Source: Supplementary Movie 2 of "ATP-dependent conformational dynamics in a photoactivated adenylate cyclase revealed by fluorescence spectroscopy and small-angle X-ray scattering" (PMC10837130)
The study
The authors use biophysical and structural methods in solution to study OaPAC, a blue-light-activated enzyme from the cyanobacterium Oscillatoria acuminata that makes cAMP from ATP, and its interaction with nucleotides. Full-length OaPAC was expressed in E. coli and purified. No cells are filmed.

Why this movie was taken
It is the protein sample of a mass photometry measurement; Supplementary Movie 1 is the buffer-only control. Purified OaPAC, about 100 nM in Tris/NaCl/MgCl2 buffer with no nucleotide listed, sits as a 20 µl drop on a clean glass coverslip. There is one grey-scale panel and no fluorescent marker is described. Binding events at the glass are converted to molecular mass using a calibration with proteins of known mass. The recording was at 1 kHz (0.95 ms exposure), with 5994 frames collected in 60 s; how the 451 frames of this file map onto that time is not stated. No scale bar or clock is given.

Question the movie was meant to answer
Are single-molecule landing events detected at the glass surface, and what mass, and so what oligomeric state, does OaPAC have at low concentration?

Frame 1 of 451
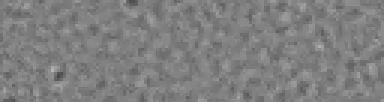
OaPAC is built from a flavin-binding BLUF domain that senses blue light, joined to a class III adenylate cyclase domain that makes cAMP from ATP. Known crystal structures show a homodimer, with the catalytic sites formed between the two cyclase domains, so pairing is a condition for activity. Each chain is about 40 kDa, so a dimer should weigh roughly 80 kDa. At about 100 nM, a weak dimer would begin to fall apart into monomers, and this measurement tests that.

Here the enzyme diffuses freely in the drop, unseen until a molecule sticks to the glass. The contrast is label-free: light scattered by the protein interferes with light reflected at the glass, and the signal scales with mass. In the usual ratiometric display, an arrival appears as a brief dark spot and a departure as a bright one.

At this moment most of the surface shows only low-contrast speckle, with no clear binding in the enlarged area. One compact dark spot at the field's edge is a candidate landing. Another dark spot abuts a bright one, perhaps a molecule shifting along the glass or an arrival beside a departure. One frame cannot confirm either as OaPAC, or give its mass.

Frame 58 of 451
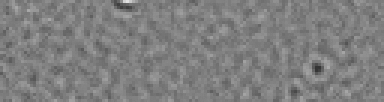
Single particles, most likely OaPAC, are now landing on the glass one at a time. Compact dark spots come up at scattered, changing sites, and the strongest, now near one end of the field, carries the pale ring expected when a particle far smaller than the optical resolution scatters light. Diffusion probably delivers the molecules at random, and electrostatic contact with the glass holds them. Each spot's fading need not mean the protein has left, because ratiometric processing cancels anything that stays put.

The spots differ in darkness, from the strong one to a fainter neighbour. That could reflect monomers, dimers or heavier species, but also how far each landing has progressed through the averaging window, so oligomeric state cannot be read by eye.

At the field's edge, an elongated dark-bright pair is probably an aggregate or loosely held particle shifting. It lies close to the first frame's candidate landing there, which is therefore less secure.

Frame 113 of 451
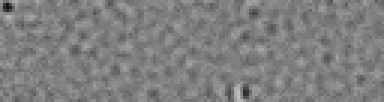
OaPAC, the likely identity of most of these particles, keeps reaching the glass one particle at a time. New compact dark spots come and go at scattered places, sometimes two or three at once and once about six, as expected when diffusion delivers molecules independently. The uneven pace is probably chance, and nothing yet shows the surface filling.

Many landings have similar, moderate contrast, which would fit one dominant species. Several candidates now barely exceed the speckle, however. A roughly 40 kDa monomer lies near the usual detection limit of mass photometry, so monomers could be missed more easily than dimers.

Some particles do not simply stick. An isolated bright spot mid-field, shortly before this frame, lies where a modest landing came up about ten frames earlier, so that particle probably let go after a short stay. At the field's edge, a dark-bright pair appeared, was absent, then returned with its order reversed, which suggests a loosely attached particle rocking back and forth. The darkest spot, in a corner, lies close to an earlier bright spot, so it may be a particle detaching and rebinding, not a fresh, heavier oligomer.

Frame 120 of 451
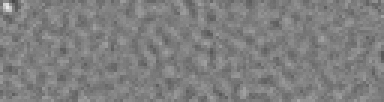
Few new particles reach the glass over this interval, while the earlier landings, probably mostly OaPAC, fade at different moments. Two moderate spots outlast their neighbours by several frames, as expected if they landed later and so leave the averaging window later. None leaves an obvious bright counterpart, so these proteins have probably stayed bound and simply become part of the static background. By the end, only a new spot at the field's edge and a few faint candidates remain; such a lull fits random arrival.

The corner particle behaves differently. Its dark signal fades, then a bright one of similar strength appears at almost the same place and begins to weaken. This is the pattern of a particle leaving the glass, and it strengthens the earlier suspicion of repeated detaching and rebinding, perhaps at a sticky site. Its strong contrast therefore says little about OaPAC's oligomeric state.

The dark-bright pair at the edge also fades, so its rocking particle has probably settled, at least briefly.

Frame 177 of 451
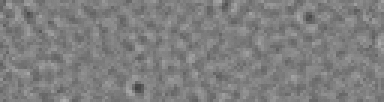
The lull was temporary: particles that are probably mostly OaPAC reach the glass again in irregular bursts. About half a dozen moderate dark spots appear together soon after the previous frame, then only a couple, then another group, then mostly faint candidates. Two clear new landings, similar in contrast and both with a pale surround, stand out now. Diffusion with independent binding would produce such uneven counts, and fresh sites evidently remain available. The similar contrasts still fit one dominant species, but whether it is the dimer needs the calibrated mass histogram.

One particle stands apart. Midway through, it lands by itself as a dark, ringed spot, and within a few frames it shifts a short way along the glass, so a bright signal opens against a very dark one. Both then fade as it settles. The overlap deepens the dark half, so its strength is poor evidence for a larger oligomer.

In the corner, the bright signal has gone completely for several frames before a weaker dark-bright pair appears to one side. That gap is longer than one hop would leave, so the first particle probably did detach, and a later arrival or shift produced the pair.

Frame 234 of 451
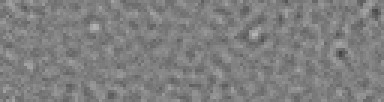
Binding at the glass now looks partly reversible: particles, probably mostly OaPAC, still land in irregular bursts, but some also move or let go. The clearest complete visit so far is an isolated bright spot with no strong dark partner, at a site where a landing of similar strength came up about 16 frames earlier. Both signals sit on the same spot, so one particle probably bound, merged briefly into the static background and left.

Another particle lands near one end, then gives a dark-bright pair with the bright half close to its landing site, as expected if it hopped sideways. In the upper part of the field, dark-bright pairs recur in nearly the same place; a bright spot finally replaces the last dark one, so a loosely held particle probably hopped and then shifted again or detached.

Most isolated landings still share moderate contrast, compatible with one dominant species. The earlier suggestion that landed proteins stay bound therefore cannot apply to all of them. Moving particles are poor evidence for mass, because overlapping signals distort their contrast.

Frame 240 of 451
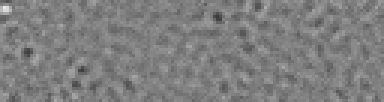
OaPAC, the likely identity of most of these particles, reaches the glass in another burst. About half a dozen dark spots arise at separate sites, not all together: one near the lower edge peaks and fades while a neighbour darkens, and two more then appear close beside each other. Landings at one end and in the upper part of the field deepen over several frames. That ramp probably reflects the averaging window filling after an abrupt attachment, not a protein growing or oligomers assembling on the glass. The clearest spots reach broadly similar contrast, still without giving a mass.

The isolated bright spot fades without a clear dark partner, which strengthens the case for a true departure. By contrast, the bright spot in the upper field gains a dark neighbour a few frames later. A single hop should produce both together, so detachment and nearby rebinding, or an unrelated arrival, fits better. A strong bright spot now brightening in one corner suggests another departure, though a partner could lie outside the field.

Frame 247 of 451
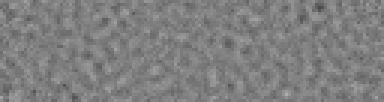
OaPAC, the probable identity of most of these particles, passes from a burst into another lull, as random arrival predicts. The earlier landings lose contrast within a few frames, in a staggered order. The strong upper-field spot and the close pair near the lower edge fade first, while a spot that peaked slightly later persists as a faint trace. None leaves a clear bright signal at its site, so these proteins probably remain stuck and have dropped out of the ratio. The sequence supports a short averaging window, not rapid unbinding.

The strong corner signal also decays without an equally strong dark partner in view, which favours departure. A weak dark spot beside it as it fades leaves a nearby rebinding possible, though it barely exceeds the speckle.

Arrival has not stopped: one modest landing appears mid-field, and two neighbouring spots then darken in the upper field at one end. They may still be building contrast, so their faintness does not identify them as monomers.

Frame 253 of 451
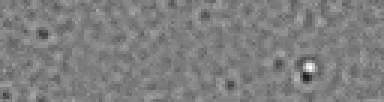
The lull ends as particles, probably mostly OaPAC, land at several separate sites in turn. One near the lower edge darkens first and is already fading as others build: a neighbour beside the new bright signal, one toward the far end, and lastly a fainter one in the upper field. This staggering fits independent arrivals.

The strongest event is a particle that was already on the glass, hidden in the static background, and has now moved. Its old site coincides with the place where the ringed particle that landed and shifted around frames 143–150 came to rest, so this is probably the same one. The old site brightens first, a dark spot emerges against it within about a frame, and both intensify. So short a lag is well inside the averaging window, so a single quick hop explains it as well as a brief release and rebinding next door. Its signal exceeds the ordinary landings, hinting at an aggregate, but the overlap makes it unusable for mass.

The two upper-field spots I thought might still be building instead faded without deepening much; weak landings or noise remain possible, and neither establishes a monomer.

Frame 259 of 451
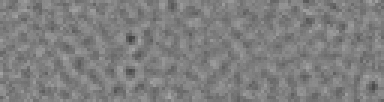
The displaced particle now appears to have settled: its bright old site and dark new site both strengthen briefly, then sink almost into the speckle with no further jump. The two halves weaken in step, as expected when one particle moves once and then stays put. Once the averaging window has passed the move, the particle simply becomes background again.

Meanwhile particles, probably mostly OaPAC, keep arriving independently. The earlier landings fade in turn without clear bright counterparts, so most have probably stayed attached. An upper-field landing deepens, then weakens. Three fresh ones follow: one in the lower field darkens and passes its peak, while a second above it and a third near the far end are still strengthening. These two neighbours lie well apart and start at different times, so nothing suggests they assembled into an oligomer. Their comparable, moderate contrasts again fit one dominant species, but cannot distinguish dimer from monomer without calibration.

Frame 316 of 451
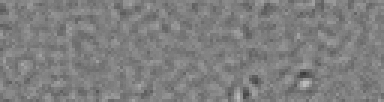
Two loosely held particles now appear to shuttle between neighbouring spots on the glass. The stronger starts from the place where the displaced particle had come to rest, so it is probably that particle and "settled" was premature. It first gives a bright signal with a dark one just below it, and the ratio then goes quiet while it stays put. A weaker sideways pair follows near the lower spot, and finally the first pattern returns with its order reversed, so the dark signal lies about where the bright one was. That fits a particle hopping away, wobbling and going back, probably held by a flexible tether or a patchy surface.

The second particle, at the lower edge, also reverses its dark-bright order. It uses the same two neighbouring sites as the rocking particle seen around frames 91–116, so it is probably the same one, quiet in between and still attached. A departure paired with an unrelated arrival could mimic one hop, but hardly these repeats. Both particles are unsuitable for weighing.

Particles that are probably mostly OaPAC still land singly at changing sites, with moderate contrast and no clear sign of surface saturation. Few isolated landings remain now, which chance would explain.

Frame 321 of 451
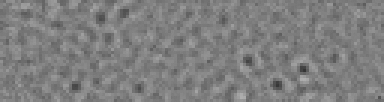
The lull gives way to a burst as particles, probably mostly OaPAC, reach the glass at about half a dozen separate sites. They start one after another: an upper-field landing and one beside the shuttling particle darken first, then others follow in the lower and mid field, with another near the lower edge just emerging. The two close upper-field spots start at different times, so they look like independent arrivals, not an oligomer assembling. Fresh landings at so many sites support chance as the cause of the lull and argue against protein depletion or surface saturation.

The shuttling particle's dark signal fades, then a stronger one builds slightly farther from the weakening bright half. It may have hopped again in the same direction, but a new molecule landing beside it would look similar, so this spot cannot be weighed reliably.

The lower-edge pair fades too, then a bright spot returns without a strong dark partner, which suggests its particle has let go or shifted again.

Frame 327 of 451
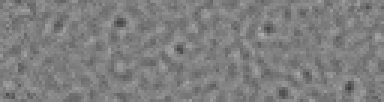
Particles that are probably mostly OaPAC replace one burst of landings with another at new sites, so binding sites on the glass are still plentiful. The earlier landings fade in staggered order, mostly without bright counterparts, as expected if the protein stays attached. A landing near one upper end darkens first and is already weakening as two more come up in the upper field, followed by one mid-field and two near the lower edge. One of the lower-edge arrivals lies very near a landing that has just faded. With no clear bright signal at the old site, a second, independent molecule fits better than a hop. Most new spots again reach similar, moderate contrast, without revealing dimer or monomer.

The shuttling particle's strong dark signal gives way to a weaker dark-bright pair at a new, oblique angle, so it probably wobbles in more than one direction. The bright lower-edge spot fades without an obvious dark partner, favouring release over a further shift.

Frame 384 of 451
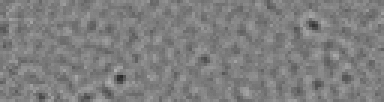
OaPAC, probably the main species here, keeps supplying the glass with new landings late in the recording. The set of occupied sites changes completely between sampled moments, from only a few spots to about seven now, so neither the free protein nor the binding sites look exhausted.

Most isolated landings so far peak at about the same contrast, so one species still dominates, but some now stand out above it. Two isolated, very dark spots with pale rings arise near each other and are gone by the next sampled moment, when two more stand out far apart among several fainter ones. None has a strong bright partner, so these are better candidates for weighing than the hopping particles. They might be dimers above a weaker monomer population, or larger species above dimers. Two molecules landing together, or spots caught at different points of the averaging window, would also differ.

The shuttling particle's area goes quiet, then a strong bright spot appears close to its last position, with a dark one some way off. It probably let go and perhaps rebound: dark spots come up around it over the next ten frames or so, the last close to the site just vacated, though any of them could be an unrelated arrival.

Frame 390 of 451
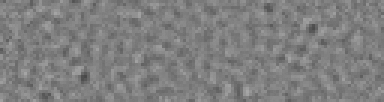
OaPAC, still the likely main species, now gives firmer evidence of more than one particle mass. The two strong landings darken, peak at similar contrast one shortly after the other, and then fade. Each reaches about twice the usual contrast of an isolated landing here. Weaker landings in the upper field and near the lower edge also pass their own peaks, yet never become nearly as dark. Comparing peaks largely removes the averaging-window explanation I raised before, so the difference probably reflects mass. A twofold step fits dimers above monomers, or tetramers above dimers. Two molecules landing almost together within one optical spot could also mimic a heavier particle, so calibration must decide.

The strong spots leave no clear bright signal, so these particles have probably stayed attached and become background. As the lower one fades, a moderate landing builds a little to one side. A small bright patch now lies against it, so a short hop by an already bound particle is at least as likely as a separate arrival. Few other landings replace the fading ones, another lull compatible with chance.

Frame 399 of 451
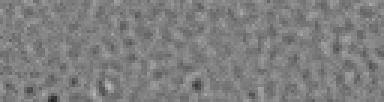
OaPAC, still the probable main species, passes from the lull into another burst. As the old landings fade, arrivals near the lower edge build in turn: the darkest peaks first, and an isolated one a little later at lower contrast. Both then fade, while a very dark spot at the edge and a clear one with a pale ring come up at new sites. Free protein and binding sites clearly remain.

The unequal peaks cannot be read as unequal masses this time. The darkest lower-edge spot has a bright flank and lies on the same two sites where the rocking particle moved back and forth earlier, so it is probably that particle shifting again. The very dark edge spot is doubtful too, because it has a lopsided bright flank and its image is cut by the edge of the field. Only the isolated, ordinary-strength landing and the ringed one can be compared fairly.

A compact dark-bright pair also appears late in the lower field, probably an already bound particle shifting.

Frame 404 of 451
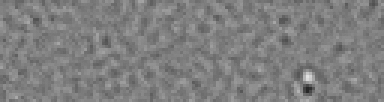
A particle already bound to the glass makes the strongest move here: its bright old site and the dark new site just below it emerge together, then intensify in step. That synchrony fits one quick hop better than detachment followed by later rebinding. It is probably the earlier shuttling particle, because its old site is the one where a dark spot came up after that particle last moved. The pair far exceeds ordinary landings, hinting at an aggregate, though overlapping signals make it unsuitable for weighing.

Isolated particles, probably mostly OaPAC, add only a little to the evidence for more than one mass. The ringed landing darkens further, peaks and fades without a bright trace, so it probably stays bound. It reaches about one and a half times the contrast of several other landings, which peak at similar, ordinary strength; speckle makes so modest a difference unsafe for a single pair of spots. Two of the weaker ones rise almost together in the upper field, but being optically separate puts them far beyond the roughly 10 nm span of one dimer, so they are separate particles landing by coincidence.

The dark edge particle fades, probably because it has settled. The bright half of the earlier lower-field pair outlasts its dark half, so that particle may have let go.

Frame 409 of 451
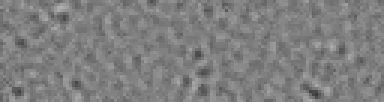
The displaced particle appears to stay at its new site: its dark and bright signals peak together, then weaken together, which supports one quick hop. As they fade, the dark signal stretches obliquely into a second spot beside it. That neighbour reaches only ordinary landing contrast, and no bright signal appears at the site just vacated, so a separate molecule landing there fits better than another hop by the heavy particle. A further shift could still be hidden by the overlap.

Elsewhere, particles that are probably mostly OaPAC arrive in a strong burst. Several landings at one end and in the upper field peak first and fade, followed by others near the lower edge. Last comes a loose mid-field group of about four, whose members start at different times and remain resolved, so chance clustering is likelier than an oligomer coming apart. An elongated dark signal in the upper field has a bright flank that persists with it, so a shifting particle is possible there and it is unsuitable for weighing.

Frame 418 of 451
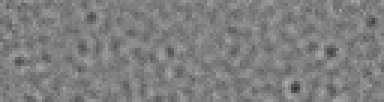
OaPAC, probably still the main species, passes through a brief lull into another burst of binding. In the mid-field cluster one landing fades, another darkens well beyond its neighbours, and two more arrive on its far side, the lower peaking as the strong one weakens. This staggered turnover supports chance clustering over an oligomer coming apart. The strong spot's bright flank fades with it, so overlapping rings or a shift make it unreliable for mass.

Particles then land at widely separated sites, so neither free protein nor binding sites are exhausted. The darkest, ringed near the lower edge, is still strengthening and looks isolated, a better candidate for weighing once it peaks. Another arises beside a landing that has just faded. With no clear bright old site, a separate arrival is likelier than a hop.

The heavy displaced particle and its neighbour fade without bright traces, so both have probably stayed put.

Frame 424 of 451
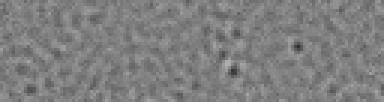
OaPAC, probably still the main species, gives several clean landings that can be followed through their peaks. The ringed particle near the lower edge deepens slightly, holds its peak briefly, then fades without a bright trace, so it probably stays bound. An isolated upper-field landing and the strong particle's lower-edge neighbour peak a little later, both somewhat fainter and closer to the usual strength. The ringed one exceeds them by only about a third to a half, which the speckle alone could nearly produce, so this comparison does not separate two masses. A single species measured with noise fits, as would a minor heavier one or two molecules landing together.

Fresh particles replace these at new sites. One with a pale ring darkens steadily and looks isolated, a good candidate for weighing. A second, mid-field, strengthens with a bright patch against it whose stronger side changes, and fainter dark spots gather just above. A particle shifting on the glass is possible, but overlapping rings from several close arrivals could produce the same pattern, so its contrast is unreliable for mass.

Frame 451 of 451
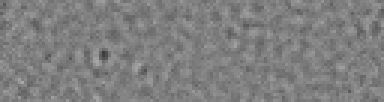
OaPAC, probably still the main species, is binding the glass right up to the end of the recording. Almost every sampled moment shows a new set of landings: one or two dark, compact particles with pale rings among several weaker ones, and sometimes only modest spots. The last strong landing comes up where nothing clear was visible shortly before, so neither free protein nor binding sites have run out.

The ringed candidate had reached its peak at the previous frame, at ordinary landing strength, and fades within about five frames without a clear bright trace, so it probably stayed bound. A few particles do not stay put. Near the lower edge at one end, a bright spot opens on the site of an earlier landing beside a new dark one, as a short hop would do. At the rocking particle's sites, a strong bright spot appears without an equal dark partner, so that particle may at last have let go.

The movie therefore supports single-particle landings, mostly retained, with a few hopping or leaving. Isolated landings share one main contrast, with only a few clearly stronger. Whether the main species is monomer or dimer rests on the calibrated histogram, and its identity as OaPAC on the buffer control. Binding to glass says nothing about cyclase activity.

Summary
OaPAC pairs a light-sensing BLUF domain with a cAMP-making cyclase domain. Crystal structures show a homodimer with both active sites at the interface between the cyclase domains [PMC11533990], so dilution that separates the chains should abolish activity. Here particles, probably mostly OaPAC, diffuse through the drop and are detected by scattering when they reach the glass. Frame numbers give the timing because their mapping onto 60 s is not stated.

Frame 1 shows only candidate signals. By frame 58 particles land singly, and through frame 451 they keep arriving, with bursts (113, 240, 321, 409) and lulls (120, 247, 316) no larger than chance predicts and no decline. Each isolated landing ramps up and down symmetrically over about 5–6 frames each way, the signature of one abrupt attachment passing through the averaging window. Very few landings are followed by a bright signal at the same site within the next 20 frames, so most particles stay bound at least that long. A few leave: one lands near frame 219 and departs near 235, and one in a corner stays only from about 112 to 119. Two others are mobile for much of the movie. One rocks between the same two lower-edge sites (91–116 and 308–317, with later activity there), and what is probably one heavy particle moves around 143–150, 254, 277, 314–322 and 405. Isolated landings share one main contrast; two at 385–387 reach about twice that.

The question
The movie answers this partly. Single-particle landings are detected: compact dark spots, often ringed, at changing sites, with clear examples at frames 58, 177, 384, 399 and 451. The buffer-only control supports OaPAC as their source: at a threshold where this movie gives about 330 dark events, the control gives about 17. The control also has a few strong dark-bright pairs, so not every particle here need be OaPAC.

Mass and oligomeric state are not answered, because the display carries no calibration. The contrasts do narrow it. Isolated landings form a single peak about five times the speckle, so one species dominates what is detected. A particle of half that mass would lie within the speckle, so if the peak is the dimer, monomers would go uncounted. Particles of 30–55 kDa are near the technique's detection limit [PMC12875028], which makes so clear a peak easier to explain as a dimer of about 80 kDa, but the averaging used is not stated and this is only a guess. At higher concentration OaPAC is a dimer by size-exclusion chromatography and scattering [PMC10634658]. The calibrated mass histogram must decide.

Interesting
1. One contrast dominates, yet two landings reach about twice it (385–387). They could be tetramers beside dimers, dimers beside monomers, or two molecules landing together. I am fairly confident of the single main peak, and have low confidence in what the strong ones are. Smaller inequalities, such as those at 418–424, are within the noise. Calibrated histograms across a dilution series would separate these: true oligomers should shift with concentration, and coincidences should rise with landing rate. Adding ATP is worth testing, since nucleotide tightens another weak dimer, tubulin, in this kind of measurement [PMC7763485].

2. A few particles move repeatedly while staying attached. The lower-edge one returns to the same two sites about 200 frames apart, which fits a particle on a flexible contact or between two sticky patches better than repeated chance arrivals. I am confident of the movement, but not of the identity, because the buffer control shows some strong pairs too. Size-exclusion chromatography just before measurement, and tracking in unsubtracted images at different salt concentrations, would help.

3. Most particles stay bound, while a few leave within about 7–16 frames (100–119, 219–235). OaPAC may bind in several orientations, perhaps through different charged faces. Retention is fairly secure; orientation is a guess. Residence times on differently charged glass, or with charge mutants, would test it.

